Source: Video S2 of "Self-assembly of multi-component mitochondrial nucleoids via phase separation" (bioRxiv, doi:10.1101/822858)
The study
The authors ask how mitochondrial nucleoids, the units made of mitochondrial DNA (mtDNA) and its packaging proteins such as TFAM, are organised. They use purified components, HeLa cells, and skin fibroblasts from normal donors and from patients with the premature aging disorder Hutchinson-Gilford Progeria Syndrome (HGPS).

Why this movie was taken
To follow nucleoids live during phototoxic stress. The cells are primary human wild-type skin fibroblasts; a companion movie shows HGPS cells. No ethidium bromide is listed for this movie. MitoTracker Deep Red marks mitochondria (magenta) and PicoGreen, a DNA dye, marks mtDNA (green). Top panel: both channels merged; bottom panel: green alone, same field. Each frame is a maximum intensity projection of a laser scanning confocal z-stack, taken every 30 s; 25 frames, with the printed clock running from 00:00 to 12:00 (read as min:s). Scale bar 2 µm. The file was identified from its label and file order; the frames alone do not distinguish wild-type from HGPS cells.

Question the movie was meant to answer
What, if anything, happens to the nucleoids and mitochondria over time under phototoxic imaging?

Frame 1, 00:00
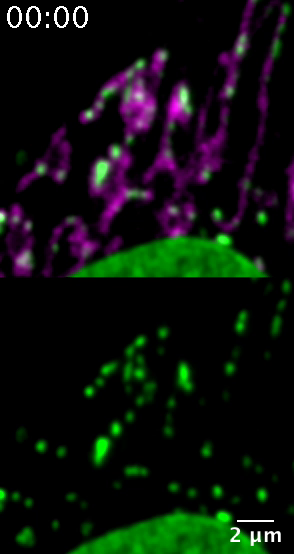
This fibroblast keeps its mtDNA in nucleoids, small bodies in which TFAM coats and compacts one or a few genome copies inside the mitochondrial matrix. From other work, a typical nucleoid is only about 100 nm across, so most spots here are blurred to the optical limit. Nucleoids are normally spaced along the mitochondrial network, which fission and fusion keep remodelling, so that mtDNA and its products are distributed along it. PicoGreen also stains the nucleus, whose edge fills the bottom of the field.

The experiment uses the imaging light as the stress: excited dyes can generate reactive oxygen species that damage membranes and DNA. The test is whether nucleoids stay small and separate as mitochondria are injured.

At the start, the mitochondria still form long, thin tubules running away from the nucleus, with many small nucleoids strung along them, and they retain MitoTracker. The system is not uniform, though: two nucleoids are already much larger and brighter, the longer about 1.5 µm, and both sit in or against thicker mitochondrial segments. They could be fused nucleoids, tight clusters or accumulated mtDNA; one projection cannot separate these. A few PicoGreen spots near the nucleus show little MitoTracker, perhaps because their mitochondria are weakly labelled or the DNA lies outside them.

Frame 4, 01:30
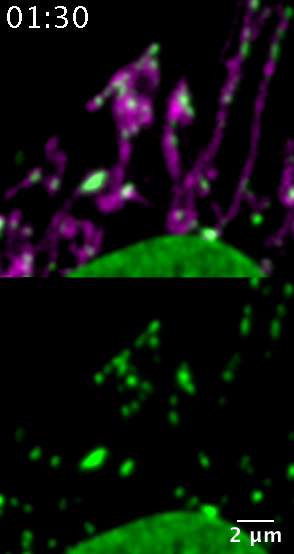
The nucleoids are starting to coalesce locally while their mitochondria remodel around them. The longer of the two large nucleoids had a smaller neighbour at its end; between 00:30 and 01:00 the neighbour disappears as a separate spot and the large body becomes rounder, then lengthens again along a new axis by 01:30. The likeliest reading is fusion, and rounding within 30 s suggests material that can flow, with the matrix membranes or tubule tension perhaps stretching it afterward. Overlap in the projection is not excluded. Nearby, an elongated or paired nucleoid compacts into a brighter spot, looks two-lobed at 01:00, then compact again, so its joining is less certain.

The mitochondrion beneath them has shortened into a thicker lump with a thin tail, possibly early swelling or retraction. The damage is not general: long tubules persist, MitoTracker is retained and most nucleoids remain separate. The other large nucleoid changes shape without clear growth.

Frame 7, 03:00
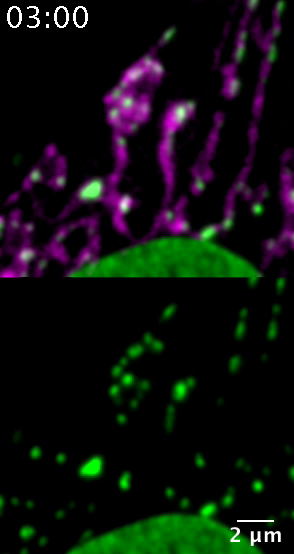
The mitochondrial network is now breaking up, while its large nucleoids keep changing shape without general clumping. One long tubule opens a gap by 02:00 that widens as the ends draw apart; by 02:30 its nuclear end has also separated, leaving an isolated fragment. This is probably fission by the Drp1 machinery, although tearing under tension or thinning below detection could look similar. A nucleoid sits near the broken end of the outer piece; in other cells, division often occurs beside nucleoids.

The largest nucleoid draws out a tail at 02:00, then pulls it back and becomes stubby, behaving as deformable, cohesive material. The wedge-shaped one resolves into a rounder body with a small lobe, and two spots lower in that tubule become one streak, a possible merger. Nearby, the meshwork draws in a side arm, and its resolvable nucleoids fall from about 14 to about 12. Most stay separate, but a few may have joined or now overlap as the arm folds in.

The thick lump noted earlier has elongated again, so it was probably reversible remodelling rather than lasting swelling.

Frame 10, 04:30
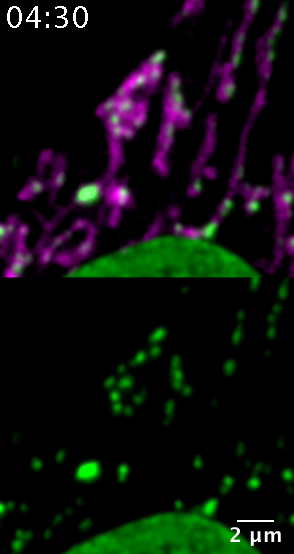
The network keeps fragmenting, and one enlarged nucleoid now loosens instead of growing. The tubule carrying the former wedge-shaped nucleoid thins at its nuclear end by 03:30, separates by 04:00 and ends in a blunt tip, again probably by fission, with tension or injury as alternatives. At its other end the mitochondrion extends a narrow tip. Its rounded nucleoid stretches along the same axis, and by 04:30 it has become a row of smaller, dimmer spots. So this body was either a tight cluster or cohesive material that the remodelling membrane could pull apart; early enlargement is not always irreversible.

The largest nucleoid behaves differently: it stays bright, compact and smooth-edged, without obvious growth. Beside it, the mitochondrion thickens into a rounder lump, possibly local swelling, though the earlier lump re-extended. The outer meshwork draws in its distal arm and its nucleoid. As it contracts, about ten nucleoids can be told apart, against about 14 during the first two minutes. Crowding has not gathered them into one mass, but some have probably joined, overlapped or dimmed out of sight.

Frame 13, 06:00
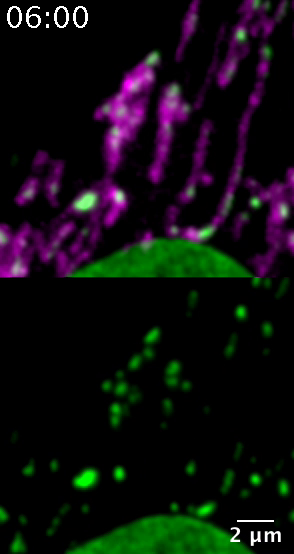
Nucleoids are now condensing into fewer, rounder bodies at several separate sites. In the tubule whose nucleoid had come apart, the row of spots draws together into one brighter body by 05:30, then looks two-lobed at 06:00. That corrects my earlier reading: the loosening was at least partly reversible, as expected of cohesive material stretched and released, although a tight cluster could look the same. In an outer tubule, neighbouring nucleoids become one round, bright spot, probably by fusion. The paired nucleoid beside the largest also becomes a single compact spot; the largest itself only changes shape.

The mitochondria remodel too. The meshwork's nuclear side tapers into a wedge and its neck thins, perhaps ahead of separation, while nucleoids line up inside the wedge without merging. The rounded lump re-extends into a thick rod, so that local thickening was not lasting swelling. Near the nucleus, a bright nucleoid that carried little MitoTracker at 00:00 now lies against a better-labelled mitochondrion; the signal at it rose about fourfold by 05:00 and remains raised. That fits a nucleoid inside a weakly labelled mitochondrion better than DNA that has escaped, although mere contact is possible.

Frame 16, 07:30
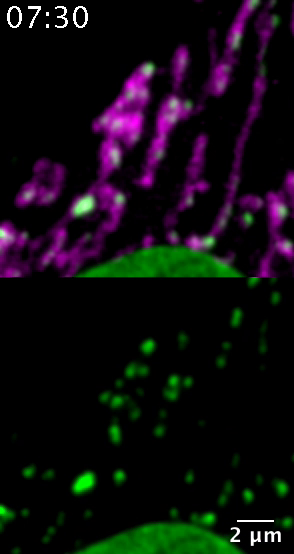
The meshwork now divides at its nuclear side, and two nucleoids join in the piece it releases. Two nucleoids lay end to end in the wedge at 06:00 and 06:30. By 07:00 the wedge is a separate oval mitochondrion holding one brighter body, so the lined-up pair has come together within a shortening matrix compartment, possibly by fusion. Close attachment is the rival: in unstressed HeLa cells nucleoids often attach and detach within 2 min without mixing a TFAM marker (PMC5595809), and one blurred body cannot tell the two apart. Drp1-driven fission is the probable cause of the separation. By 07:30 the fragment again touches the meshwork and has a tail toward the nuclear side; renewed fusion or simple overlap could explain this. Its nucleoid lengthens with it but stays one body.

Other nucleoids stretch and shorten reversibly: the streak beside the nucleus lengthens, then compacts, and the recently fused outer one elongates. The largest stays intact without clear growth. Two mitochondrial arms curl into a loop, a form seen in other stressed cells, yet their nucleoids remain separate. MitoTracker is not being lost; its mean signal is about 15% above the start. PicoGreen outside the nucleus has meanwhile fallen by nearly half, against about 15% over the nucleus, so bleaching, dye loss or mtDNA change must be weighed when spots fade.

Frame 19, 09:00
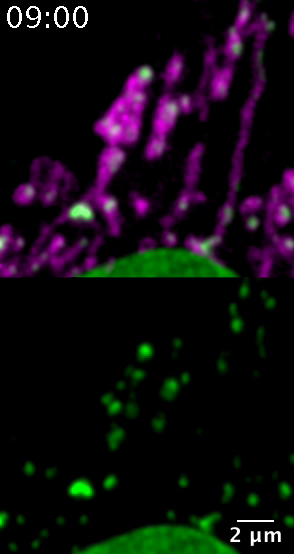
The mitochondria keep dividing while their enlarged nucleoids bend and spread without breaking apart. The tubule beside the meshwork thins near its nuclear tip at 08:00 and has released that tip by 08:30, probably by Drp1-driven fission. The small fragment keeps MitoTracker but shows no detectable PicoGreen, so this division may have left mtDNA behind. In the same tubule, two adjoining nucleoids become one broad body by 08:00, probably by fusion, though it is still uneven at 09:00.

The largest nucleoid goes from oval to wedge to a notched crescent, still bright and in one piece. A bending mitochondrial membrane may be moulding it, as expected of soft, cohesive material. The nucleoid at the nuclear foot of the long tubule likewise spreads into a branched shape. In the piece released from the meshwork, the nucleoid broadens and dims as its mitochondrion stretches, so compaction there is not permanent.

The meshwork gathers into a tight, brighter wedge with small unlabelled gaps. It still holds about eight separate nucleoids, almost as many as at 07:30, so crowding does not pull them into one mass, although some of the roughly 14 seen at first are no longer resolved. The long tubule also thickens, from about 0.40 µm apparent width at 00:00 to about 0.52 µm, which suggests mild swelling rather than purely local lumps.

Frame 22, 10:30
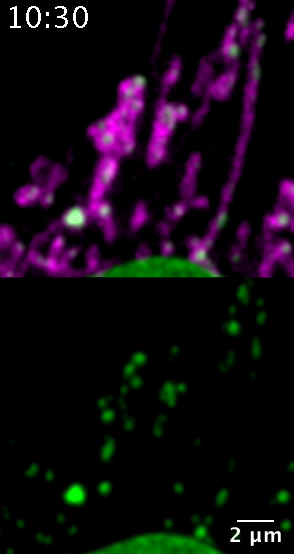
The largest nucleoid now relaxes from a notched crescent into a compact, nearly round body: the notch is gone by 09:30, it is a blunt oblong at 10:00 and almost round at 10:30. Recovery within about 90 s, without visible breakup, supports soft, cohesive material rounding up under something like surface tension once deforming forces ease, though projection of a rotating body could contribute. The branched nucleoid at the nucleus likewise pulls in to a small spot.

The released piece's nucleoid compacts by 10:00 and lengthens again by 10:30. In the tubule beside the meshwork, the recently merged body stretches, then looks lobed and looser, so that fusion may be incomplete. A small side bud now adjoins it, its nucleoid still separate.

The bright nucleoid near the nucleus that started poor in MitoTracker vanishes between 09:00 and 09:30. By then a small MitoTracker-labelled body surrounded it, and it had dimmed by more than a third since 06:00, so exit of the whole mitochondrion from the volume is as likely as DNA or dye loss. The fragment without detectable PicoGreen persists, and the meshwork still shows about eight separate nucleoids. Across the cytoplasm, PicoGreen is now about half its starting level, while nuclear PicoGreen has dropped by only about 15%; bleaching, dye loss and mtDNA loss could all contribute.

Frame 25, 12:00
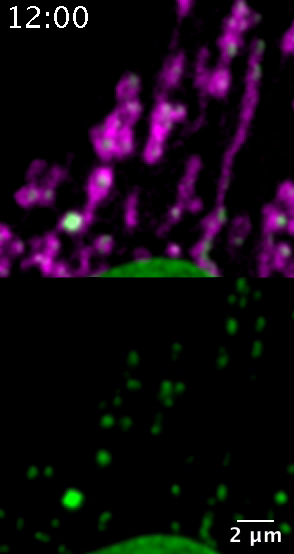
The mitochondria finish the recording more fragmented and thicker, while their nucleoids show less PicoGreen. The piece released from the meshwork now stands clear of it, arguing that their contact was overlap or only transient. Its nucleoid, elongated at 10:30 and two-lobed at 11:00, rounds up by 12:00 as the mitochondrion around it swells into a bulb with a tapering tail. Beside that tail, a nucleoid-bearing segment stretches to a thin link by 11:30, then becomes a separate small, round mitochondrion, probably by fission. Its nucleoid, compact since about 06:00, bends into a C at 11:30 and is two-lobed at 12:00, so that earlier joining may not have been lasting.

The largest nucleoid stretches to an oval at 11:30 and is nearly round again 30 s later, behaviour consistent with viscous material under surface tension, though rotation could mimic it. The lobed nucleoid beside the meshwork compacts, stretches and becomes lobed again, so stable fusion there remains unproven.

PicoGreen outside the nucleus is down by about two-thirds from the start, so missing small nucleoids cannot all be counted as mergers. Many still persist. The long tubule survives but is about 40% wider than at 00:00, and mean MitoTracker signal is up by about a third. Phototoxic stress is the likely driver, but without a low-light control, ordinary remodelling cannot be separated from it.

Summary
Fibroblast mitochondria carry mtDNA in TFAM-packed nucleoids, while fission, fusion and membrane movement redistribute them. At 00:00 long tubules held many small nucleoids, but two were already enlarged. The largest probably absorbed a neighbour by 01:00, then mainly changed shape. From 02:00 tubules broke into shorter pieces, probably by fission. Nucleoids elsewhere came together locally: an outer group and the pair beside the largest by 06:00, and a lined-up pair by 07:00 as the meshwork released their mitochondrion. Joining was often not lasting: the second enlarged nucleoid had loosened into a row of spots by 04:30, then partly regathered; the released piece's body looked two-lobed at 11:00 before rounding; the pair beside the largest was two-lobed again at 12:00. The largest went from crescent-shaped at 09:00 to almost round at 10:30 and 12:00, as soft, cohesive material would. By 12:00 mitochondria were shorter and thicker, with the surviving long tubule widened from about 0.40 to 0.57 µm. Mean MitoTracker rose by about a third, while PicoGreen outside the nucleus fell by about two-thirds, against about 15% over the nucleus while it could be measured.

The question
Partly answered. During imaging, mitochondria fragment and thicken, while some nucleoids coalesce, deform and become rounder. Fragmentation shows between 00:00, 03:00 and 12:00; probable joinings at 00:30–01:00, 05:30–06:00 and 06:30–07:00; shape recovery at 09:00–10:30. The response is uneven: some joined bodies loosen, and many small nucleoids stay separate. The largest was already enlarged at 00:00, so its origin is unseen. Liquid-like fusion is plausible, but 30 s projections cannot exclude overlap, rotation, tight clustering or the reversible attachment without mixing seen in unstressed HeLa cells (PMC5595809). Falling PicoGreen also hides small nucleoids. Light on red mitochondrial dyes can by itself reshape fibroblast mitochondria (PMC11853634), which supports phototoxicity, but without a low-light control it is the likely cause, not a demonstrated one. This movie alone cannot say how HGPS cells differ.

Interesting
1. The contracting meshwork's nucleoids never collapse into one mass, yet about 14 resolvable spots become about ten by 04:30 and eight by 09:00, two of them having left in the released piece. Some joining, overlap and dimming are probably mixed here. Cristae or separate tubules may keep the rest apart, as clustered nucleoids also stay discrete in swollen A549 mitochondria (PMC7993880). The cause is a guess. Test: live super-resolution of inner membrane and TFAM, with cristae disrupted by MICOS or OPA1 depletion.

2. A fragment released by 08:30 keeps MitoTracker but shows no detectable PicoGreen through 12:00. Clustering mtDNA into fewer bodies could make such DNA-free pieces commoner. Moderate confidence, as dim nucleoids may be missed. Test: mtDNA FISH with TFAM staining, and counts of empty fragments with and without light stress.

3. Nucleoids lose PicoGreen much faster than the nucleus does while MitoTracker rises. Bleaching of a small dye pool, dye leaving injured mitochondria or mtDNA damage could explain it. The difference is fairly sure, its cause open. Test: restain with PicoGreen after imaging, and compare anti-DNA and TFAM signals inside and outside the illuminated area.

